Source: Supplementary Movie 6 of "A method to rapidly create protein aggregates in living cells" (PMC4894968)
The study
The authors engineer a protein whose folding state depends on a small cell-permeable ligand, Shield-1 (S1). It consists of a destabilizing domain derived from human FKBP12 (L106P), which S1 binds and stabilizes, fused to superfolder GFP. They express it in cultured cells and follow the GFP with and without S1.

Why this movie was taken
It tests a version targeted to the nucleus by a nuclear localization signal at the N terminus, stably expressed in HEK293 cells. Cells were kept in medium with S1, which was withdrawn at time 0; the described withdrawal method is adding purified FKBP(F36V) protein to the medium to draw S1 out of the cells. A companion movie shows cells kept in S1 throughout. Single panel, greyscale, taken to be the GFP fusion signal; live time-lapse fluorescence microscopy at 37 °C and 5% CO2. The printed clock gives minutes, from -10 to 798 (55 frames). Frame interval not stated; no scale bar in the frames.

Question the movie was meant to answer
Does the distribution of the nuclear-targeted GFP fusion change after S1 is withdrawn, and if so how and when?

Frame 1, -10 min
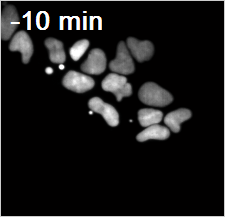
These HEK293 cells carry a protein whose fold depends on a drug. Its FKBP12(L106P) domain is intrinsically unstable, and Shield-1 holds it folded by occupying its binding pocket. The fused superfolder GFP folds robustly on its own, so it should keep reporting where the protein is even if its partner domain unfolds. The N-terminal localization signal engages importins, which carry the fusion through nuclear pores. Withdrawing S1 will present the nucleus with a sudden load of misfolded protein, which chaperones could hold soluble, proteasomes could degrade, or which could cluster or leave the nucleus. Loss of signal would suggest degradation; redistribution would point to sorting or aggregation.

For now S1 is present and the protein behaves as a folded, soluble nuclear protein: it fills about a dozen nuclei, many of them lobed or bent, while the cytoplasm is essentially dark, so import and retention are effective. Modest mottling probably reflects nuclear thickness and internal structure, and no compact intranuclear foci stand out. Nuclei differ severalfold in brightness, probably through differing expression. A few compact bright bodies already lie outside the nuclei. They could be cytoplasmic aggregates or remnants of dead cells, and since they predate withdrawal they must not be counted as a response to it.

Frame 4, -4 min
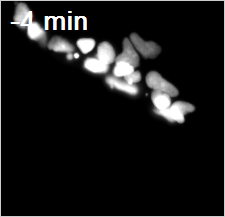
The colony margin recoils abruptly, and the nuclei are carried and deformed with it. After little change up to -6 min, within about two minutes the nuclei nearest the cell-free area are swept inward, crowd together and narrow; the elongated one at the edge becomes a thin bar. Nuclei deeper in the colony move less and keep much of their shape. HEK293 cells adhere weakly, so their edge probably lost its grip and rounded up under actomyosin tension, perhaps during the wash or medium exchange preparing for S1 withdrawal, though no fluid change is visible.

The marginal nuclei become much brighter, some saturated, while the deepest stay dim. New synthesis could not plausibly achieve this so quickly; nuclei probably thicken, tilt and overlap, stacking more GFP along the light path. Saturation hides their internal texture, but the fusion still appears largely nuclear. Because S1 is not yet withdrawn, this is a mechanical disturbance, not the unfolding response, and makes -10 min a poor brightness baseline.

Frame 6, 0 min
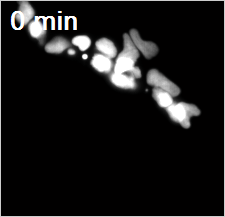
The colony edge is still contracting as the withdrawal clock reaches zero, but more slowly than in the earlier sudden recoil. Marginal nuclei keep shifting and rounding: the thin bar at the edge becomes a short, broad mass, and the blurred tail beneath the cluster farther along the margin is drawn in. Two overlapping nuclei separate into distinct ovals, which supports overlap as one source of the earlier extra brightness. The nuclei are probably relaxing as their cells shorten and thicken, with their lamina and chromatin following the changing actomyosin load.

The fusion itself gives no sign of unfolding. The unsaturated inner nuclei remain smooth, without new foci, and the cytoplasm stays dark. One bright body outside the nuclei drifts away from its dimmer companion, so the two are not one fixed structure. S1 withdrawal is only starting, so this is the better reference for fusion distribution, although saturation hides the interior of the brightest nuclei.

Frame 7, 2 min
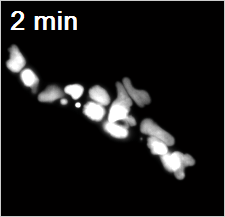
The fusion is still folded and nuclear two minutes into withdrawal: the unsaturated nuclei stay smooth, no new foci appear, and the cytoplasm stays dark. This is plausible, because S1 must come off its domain, cross the nuclear pores and plasma membrane, and be trapped outside by FKBP(F36V) before the fusion is left unprotected. The frames don't show how much S1 remains inside the cells.

The whole colony shifts together, with nuclei and extranuclear bodies keeping almost the same spacing, so the dish or stage was probably moved, perhaps while the scavenger protein was added. This is not migration or a second recoil. The bright body that drifted earlier now keeps its distance from its dimmer companion.

The real cellular change is small: the lowest nucleus of the central cluster becomes a more compact, sharper oval, as if marginal cells are still settling after the recoil, though a slight focus change could contribute.

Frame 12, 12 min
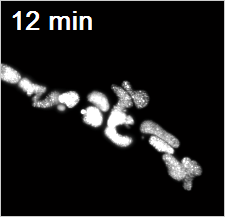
The fusion begins to condense inside the nuclei: within minutes of withdrawal, its even nucleoplasmic pool breaks into many tiny foci. The unsaturated nuclei are still smooth at 6 min, finely grained by 8 min and clearly speckled by 10 to 12 min. Probably S1 is now leaving, the FKBP12(L106P) domain unfolds, and its exposed hydrophobic surfaces stick together, nucleating small assemblies at many sites while superfolder GFP stays fluorescent.

The near-simultaneous onset in dim and brighter nuclei fits a shared loss of ligand. The dim extranuclear body stays smooth, so camera noise or sharper focus is an unlikely explanation. The cytoplasm remains dark and no wholesale signal loss is evident, arguing against bulk export or rapid degradation so far; saturated nuclei cannot be judged.

Between 8 and 10 min, nuclei at one end of the colony shift and bend abruptly, probably another adhesion or tension change. The speckling precedes this and also appears in less displaced nuclei, so deformation is not its likely cause.

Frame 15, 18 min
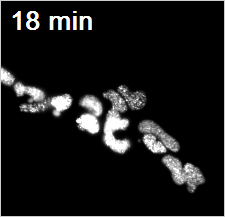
The fusion keeps moving from the soluble pool into foci. In the dimmer nuclei, the nucleoplasm between foci darkens while the points stay bright, most clearly in the pair at the inner edge of the colony and in the narrow nucleus toward its far end. This is what growing assemblies would do as they draw in unfolded monomers, although some dimming could come from degradation or bleaching. The foci remain tiny and numerous, with no single large inclusion, so widespread nucleation still outweighs visible coarsening. Dense chromatin may restrict their merging.

Progress differs between cells: the long nucleus is only finely grained, and the bean-shaped central one stays comparatively smooth, perhaps because it lies out of focus. Grain now shows in the compact nucleus beside the long one and at the rims of some saturated nuclei, so brighter cells are responding too.

The cytoplasm stays dark, giving no sign of export. Nuclei keep shifting and bending gradually, and two extranuclear bodies come to touch or overlap neighbouring nuclei, which need not mean fusion.

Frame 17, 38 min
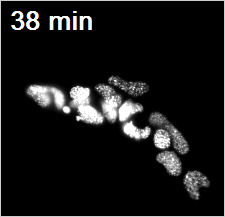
The fusion has now condensed into foci in nearly every nucleus that can be judged, but the foci stay small. The long nucleus, only finely grained at 18 min, now carries distinct points, and its compact neighbour and several bright marginal nuclei are plainly speckled. In the dim inner nucleus and the notched one at the colony's far end, the nucleoplasm between points is darker, consistent with further recruitment of soluble protein, although protein loss, bleaching or nuclear thinning could contribute.

No large inclusion forms in the nuclei and the foci are not clearly bigger, so coarsening remains slow; chaperone binding or confinement by chromatin might limit it. The cytoplasm stays dark, giving no evidence of bulk export.

Meanwhile, the cells keep rearranging: the chain shortens, the central fused-looking mass resolves into separate nuclei, and the compact nucleus rounds up. The bright extranuclear body stays smooth, and such bodies predated withdrawal, so it is not evidence of expelled foci.

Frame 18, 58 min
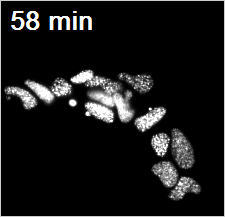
The colony is spreading again, and this exposes how widely the fusion has condensed. The crowded nuclei separate along a looser arc, and the long nucleus broadens into an oval, as if its cell is re-adhering and flattening. Several formerly saturated marginal nuclei now resolve into dense speckles, so high expressers have also formed foci rather than keeping a soluble pool. Their loss of brightness is probably mostly thinning and less overlap, the reverse of the recoil, though degradation or bleaching could contribute.

In the compact nucleus and the dim inner one, foci stand apart with darker gaps and look perhaps slightly coarser, which would fit slow growth by recruitment or merging. Still, no dominant inclusion forms. Two central nuclei look smooth, but their blurred edges suggest they lie out of focus, not that they resist unfolding.

The cytoplasm remains dark. Small bright bodies touch two nuclei, but one was already there and the other may be the earlier spike on the crescent-shaped nucleus, so neither demonstrates expulsion of foci.

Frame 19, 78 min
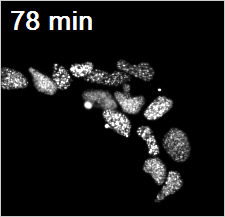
The fusion's foci are beginning to coarsen inside the nuclei. In the marginal nucleus with the attached bright body, and in the bright one next to the dim inner pair, the dense speckle of 58 min gives way to larger clumps with clear dark gaps. Foci are probably growing by recruiting soluble protein and by merging when they meet; dark gaps may also include nucleoli or dense chromatin, and nuclear thinning makes them easier to see. Coarsening is uneven: the large oval nucleus stays finely grained, perhaps because it holds less fusion protein, and no nucleus has a dominant inclusion.

The bent central nucleus, blurred before, now shows fine grain as it dims and widens, supporting poor focus or thickness as the reason it looked smooth. Its neighbour remains too blurred to judge.

Cells keep remodelling: the compact nucleus stretches into a narrow, waisted shape, yet keeps its foci. A small body beside the tilted nucleus now lies apart from it, so it was probably never anchored there. The cytoplasm stays dark.

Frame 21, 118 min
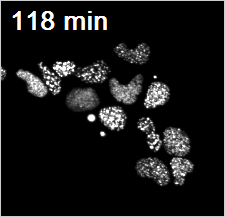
The fusion's foci keep coarsening, now in nuclei that lagged. The large oval nucleus, finely grained at 78 min, carries discrete bright points, and the bent nucleus beside it resolves into separated speckles. Small assemblies are probably still merging or recruiting soluble protein, yet each nucleus retains many foci rather than one inclusion. In the waisted nucleus, foci border dark spaces, perhaps nucleoli or dense chromatin that exclude them.

Condensation is uneven: the U-shaped and tapered nuclei remain finely grained despite fairly clear outlines, so the earlier focus explanation is not sufficient for all the smoother nuclei. Slower S1 loss, lower fusion concentration or stronger chaperone holding could contribute. The broad, dim central nucleus is still soft-edged and hard to judge.

The cells continue spreading and reshaping their nuclei. Both bright bodies now stand clear of nuclei they touched, showing that they are separable; since such bodies predated withdrawal, this is not evidence for expulsion. The cytoplasm stays dark, arguing against bulk export.

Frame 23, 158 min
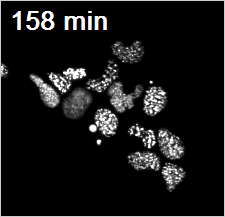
The fusion stays trapped in many foci, and the split between condensed and lagging nuclei persists. In several condensed nuclei, the points join into short bars and irregular clumps with dark gaps, clearest in the oval nucleus beside the U-shaped one. Assemblies may be sticking without rounding up, as gel-like rather than freely flowing material would, although nuclear motion or projection could also link foci. No dominant inclusion forms.

The tapered, U-shaped and broad dim nuclei remain finely grained without distinct large foci. The tapered nucleus is bright, while the dim notched one is speckled, so low fusion concentration alone is an unlikely explanation for the lag. Slower S1 loss or stronger chaperone holding would fit better.

Cells keep deforming their nuclei: the U-shaped nucleus becomes lobed with a constricted arm, and its speckled neighbour bends and narrows, yet foci persist. The cytoplasm stays dark, so there is still no sign of bulk export.

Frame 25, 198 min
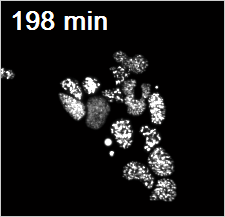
The fusion stays condensed in the nucleus while its assemblies keep coarsening slowly. In the nucleus beside the bright bodies, short bars thicken into connected clumps with wider dark gaps. In the waisted nucleus, clumps border a dark space, possibly a nucleolus. Irregular clumps again suggest sticking without full fusion, and no dominant inclusion forms.

The lag is partly ending: the U-shaped nucleus resolves distinct fine points, most clearly in its curved base, and the tapered one is more plainly grained. This favours delayed unfolding or nucleation over lasting protection, though sharper focus could help. The broad dim nucleus remains nearly smooth.

Cells at the tapered end draw in toward the colony, faster after 178 min, probably through contraction or migration. The notched nucleus becomes a two-lobed dumbbell, and the bent speckled one separates into two patches, perhaps joined by an unseen thin bridge. Foci persist and the cytoplasm stays dark, so nothing indicates nuclear-envelope breakdown and mitosis, or bulk export.

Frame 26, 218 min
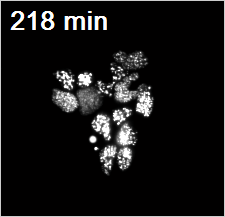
The colony contracts again, and the foci survive the squeeze. The cells at the lower end pull inward while the dumbbell nucleus at the opposite end stays nearly in place, so this is tissue shortening rather than a stage shift. As in the earlier recoil, actomyosin tension probably overcame weak HEK293 adhesion. The nuclei beside and below the bright bodies narrow. The large oval one bunches into a saturated, soft-edged mass, its brightness and halo more likely from thickness and defocus than from new protein or export.

The fusion remains clumped wherever texture is readable, so deformation neither disperses the assemblies nor drives them into one inclusion. The apparently larger bright patches in compressed nuclei may be foci stacked in projection, not true coarsening.

The U-shaped nucleus twists, one arm stretching toward its speckled neighbour; its fine points are less distinct, so its catching up is unconfirmed. The broad dim nucleus reshapes but stays nearly smooth, still lagging. The cytoplasm remains dark.

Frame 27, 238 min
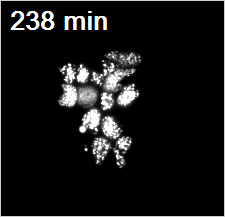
The fusion stays condensed as the colony packs tighter: cells on opposite flanks draw toward each other, and most nuclei become more compact. The broad dim nucleus rounds up, shrinks and brightens together, so it is probably concentrating or thickening its existing protein rather than making more. It shows a faint grain but no discrete foci, so after nearly four hours it still lags. The tapered nucleus folds into a notched shape and shows dense bright points, but because compression brightens it too, further condensation is only probable.

In the small central nucleus, clumps now ring a dimmer core, perhaps a nucleolus that excludes them. The soft-edged oval mass regains a speckled rim, supporting thickness or defocus as the cause of its halo. The U-shaped nucleus extends one arm while its neighbour pulls away, and the lower nucleus pinches into a head and tail, with clumps in both. Strong deformation thus neither disperses the foci nor gathers them into one inclusion. The cytoplasm stays dark apart from glow around thick nuclei, and the large bright body again touches a nucleus.

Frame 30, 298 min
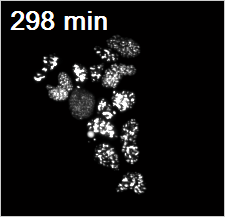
The colony relaxes and spreads again, and the flattening nuclei reveal two states of the condensed fusion. As the outermost cells move apart and the lowest nucleus splays out, saturated nuclei resolve into thick, irregular clumps separated by almost dark nucleoplasm. Little soluble protein seems to remain there, and the assemblies stay clustered without rounding into one inclusion. The small central nucleus breaks its ring of clumps into separate pieces, so that ring was not a rigid shell.

The folded, formerly tapered nucleus and the U-shaped one dim as they open, but keep a denser population of finer foci. Compression therefore probably explains much of the former's apparent condensation at 238 min. The broad dim nucleus expands and fades early, supporting thickness as the cause of its brightening; by 298 min it shows fine grain, perhaps delayed nucleation or simply thinner, sharper optics.

Isolated bright points lie beside a few nuclei, but nuclear lobes or existing debris could explain them. The cytoplasm shows no bulk export.

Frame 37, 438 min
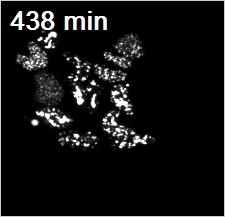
The fusion now passes from many foci toward a few dominant assemblies in some nuclei. Next to the small central nucleus, one nucleus draws its clumps into a thick elongated mass already by 318 min; the mass loosens into several pieces around 358 to 378 min, then by 438 min is again one dominant body with few satellites. The small central nucleus narrows and comes to hold a rod-like body by about 378 to 398 min. The nucleus beyond the folded one, stretched so that its clumps lay in two groups, draws together again by 358 min and carries curved, ribbon-like clumps. Clumps are probably colliding and sticking; their failure to round up fits gel-like material, and narrowing of the nuclei may have pressed them together.

The broad dim nucleus shows discrete fine points by about 318 min, and they sharpen gradually to 438 min. They persist as it narrows and spreads again, so thinning alone is unlikely and delayed, gradual condensation becomes more probable. The folded nucleus stays in the fine-focus state.

The colony contracts abruptly near 338 min, then spreads, and the foci persist throughout. Between 358 and 398 min the U-shaped nucleus separates into two finely grained bodies, either lobes or formerly overlapping nuclei; both keep foci, so this is not evidence of mitosis. A faint, smooth haze fills the ovals around the elongated mass and the rod, so some fusion probably remains soluble there. The cytoplasm shows no bulk export.

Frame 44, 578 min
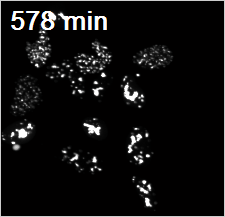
The fusion keeps consolidating as the colony disperses, and more nuclei reach the few-large-assemblies state. In the nucleus on the outer flank, separate clumps join between about 478 and 518 min, while the nucleus is narrow, into a thick curved mass that persists as the nucleus broadens again. Compression may help clumps meet, and they then stay stuck; in other cells squeezed through constrictions, nuclear condensates also fuse and remain fused afterwards (PMC11574006). The nucleus beside the smooth extranuclear body more gradually forms a dominant mass.

The neighbour's elongated mass becomes branched by 518 min and keeps that form for an hour, while the small central nucleus's rod bends into a hook. These assemblies deform and stick without rounding, which favours gel-like or solid material over liquid droplets.

The two finely grained bodies from the U-shaped nucleus touch at one end by 478 min, part briefly near 538 min and form one U-shaped outline again by 558 min. They are therefore probably lobes of one nucleus joined by a thin bridge, though repeated overlap of two nuclei is not excluded. The lower pair separates into distinct nuclei with fewer, coarser clumps, revealing earlier overlap. The folded and broad dim nuclei still hold many fine foci, now more distinct in the latter, so its lag is in coarsening.

A faint, sharp-edged oval surrounds the branched mass, wider than the mass itself, which fits residual soluble fusion better than glow. The cytoplasm shows no bulk export.

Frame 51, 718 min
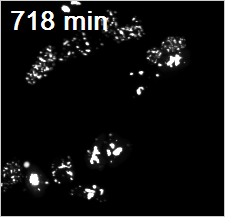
The fusion keeps consolidating, and the most advanced nuclei now hold one to a few compact masses. In the nucleus that moves beside the branched one, linked clumps become about four thick bodies by 638 min and then three dominant ones. The nucleus accompanying the smooth extranuclear body leaves the field partly, then returns with nearly one rounded mass. The flank nucleus's curved mass also bunches up. These assemblies can therefore become compact over hours; together with the persistent branched mass and hook, this suggests slow, viscoelastic merging rather than a fully rigid solid, though rotation could alter their outlines.

The faint haze around the large masses fills smooth ovals with a dark gap between two neighbours, which favours soluble fusion over simple glow. It brightens in three of these cells between 698 and 718 min, probably through thickening, new synthesis or release from assemblies; the smooth extranuclear body does not brighten, arguing against stronger illumination. The hook-bearing cell does the opposite: its haze fades from about 578 min and is gone by 698 min, while its hook and smaller bodies stay bright. Its soluble fusion may have been used up, degraded or lost through a leaky membrane, and its bodies can no longer be placed in a nucleus.

The broad dim nucleus narrows and now shows coarser, separated foci, so it is probably following the same course later. The fine-focus oval constricts into two speckled lobes. The colony splits into two groups without bulk export to the cytoplasm.

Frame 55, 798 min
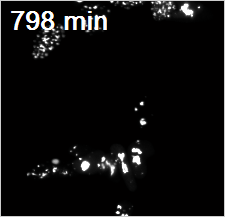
The fusion ends the movie condensed, with cells at different stages: after more than 13 hours some hold one or two large masses, while others keep many fine foci. The three bodies near the branched mass become two that touch, part and draw close again, so contact alone does not ensure merging. As its cell elongates, the branched mass stretches into two lobes joined by a thin neck, while the hook closes into a compact body. The assemblies thus still deform under load, as viscoelastic material would.

The hook and its two smaller companions move together toward the lower group, barely advancing until 758 min and then quickly to the end, so they still seem tethered in one cell although no haze surrounds them. The constricted fine-focus nucleus regains one outline without dividing.

A dim soluble pool now seems to reach beyond the nucleus in the most advanced cells. In the flank cell from about 738 min, a brighter oval of haze around the mass continues into a fainter, spindle-shaped skirt, probably cytoplasm. The haze around the branched mass becomes a long capsule, longer than most speckled nuclei, which could be cell-wide fusion or an elongated nucleus. This might be leakage, or new protein that was never imported. It is far dimmer than the foci, so nuclear condensation, followed by slow, uneven coarsening, remains the main response.

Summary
Shield-1 keeps the FKBP12(L106P) domain folded, and the localization signal carries the fusion into the nucleus. While the ligand is present, the fusion is nearly uniform in about a dozen nuclei (-10 min), and this holds through 6 min after withdrawal. Fine grain appears at 8 min and clear speckles at 10 to 12 min, probably because the unfolded domains expose sticky surfaces and nucleate assemblies at many sites. The nucleoplasm between foci darkens by 18 min, as expected if soluble protein is recruited. Most readable nuclei are speckled by 38 min.

Foci coarsen from about 78 min, forming irregular clumps by 158 to 298 min. From about 318 min some cells gather them into one or a few large masses, while others keep many foci to the end at 798 min. Late on, a dim diffuse pool surrounds the large masses in several cells. The superfolder GFP stays fluorescent throughout. Meanwhile the weakly adherent cells repeatedly contract and spread, changing nuclear shape and brightness without dispersing the foci.

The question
Yes, the distribution changes: a diffuse nuclear pool becomes many foci, starting about 8 min after withdrawal, and these slowly coarsen into fewer, larger assemblies. The frames at 6 to 18 min show the onset, 118 and 298 min the growth, and 318 to 798 min the large masses. In the companion movie, nuclei kept in S1 stay smooth to 798 min, although those cells also move, deform and are imaged equally long. S1 loss is therefore the likely cause. A second withdrawal movie of this line shows grain from about 5 to 6 min, so the onset is reproducible. Related work finds that the untargeted fusion also assembles within minutes of S1 washout into amorphous aggregates that enlarge over hours (PMC11648907).

No bulk export is visible, but weak signal is cut to black in these frames and there is no nuclear marker. The dim skirt around the flank cell's mass from about 738 min probably lies in cytoplasm, and the bodies of the hook-bearing cell can't be firmly placed. Saturation and changing cell thickness also prevent judging degradation from brightness.

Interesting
1. Neighbouring cells coarsen at very different rates. The broad dim nucleus shows discrete foci only by about 318 min and large ones much later, and a bright tapered one also lags, so expression alone seems insufficient. Chaperone capacity or S1 loss may differ. The lag is fairly certain, its cause unknown. Test: inhibit Hsp70 and track single cells with calibrated GFP levels.

2. Large assemblies stick in branched or hooked shapes for an hour or more, yet later stretch or compact, suggesting viscoelastic material; the chromatin network may also hinder merging, as modelled for nucleoli (PMC8613291). Confidence is moderate, because rotation can mimic shape change. Test: photobleaching recovery, three-dimensional imaging, and adding S1 back to young and old assemblies to see whether they dissolve.

3. No division was seen in over 13 hours after withdrawal, whereas at least two cells kept in S1 clearly divide (about 258 to 318 and 398 to 458 min) and a third probably does: the fusion floods an enlarged cell, then returns to separate daughter nuclei. Aggregates or the early detachment might delay the cycle. Confidence is low to moderate: each movie shows few cells, and some left the field. Test: compare mitoses with and without S1, using a histone marker, which would also locate late assemblies.

4. Cells with large masses diverge in their soluble pool: several gain a brighter haze late on, while the hook-bearing cell loses its own by about 698 min. Stress, leakage or renewed synthesis could explain this. Confidence is moderate for the change, low for the cause. Test: add a nuclear-envelope marker and a death dye, and block translation.

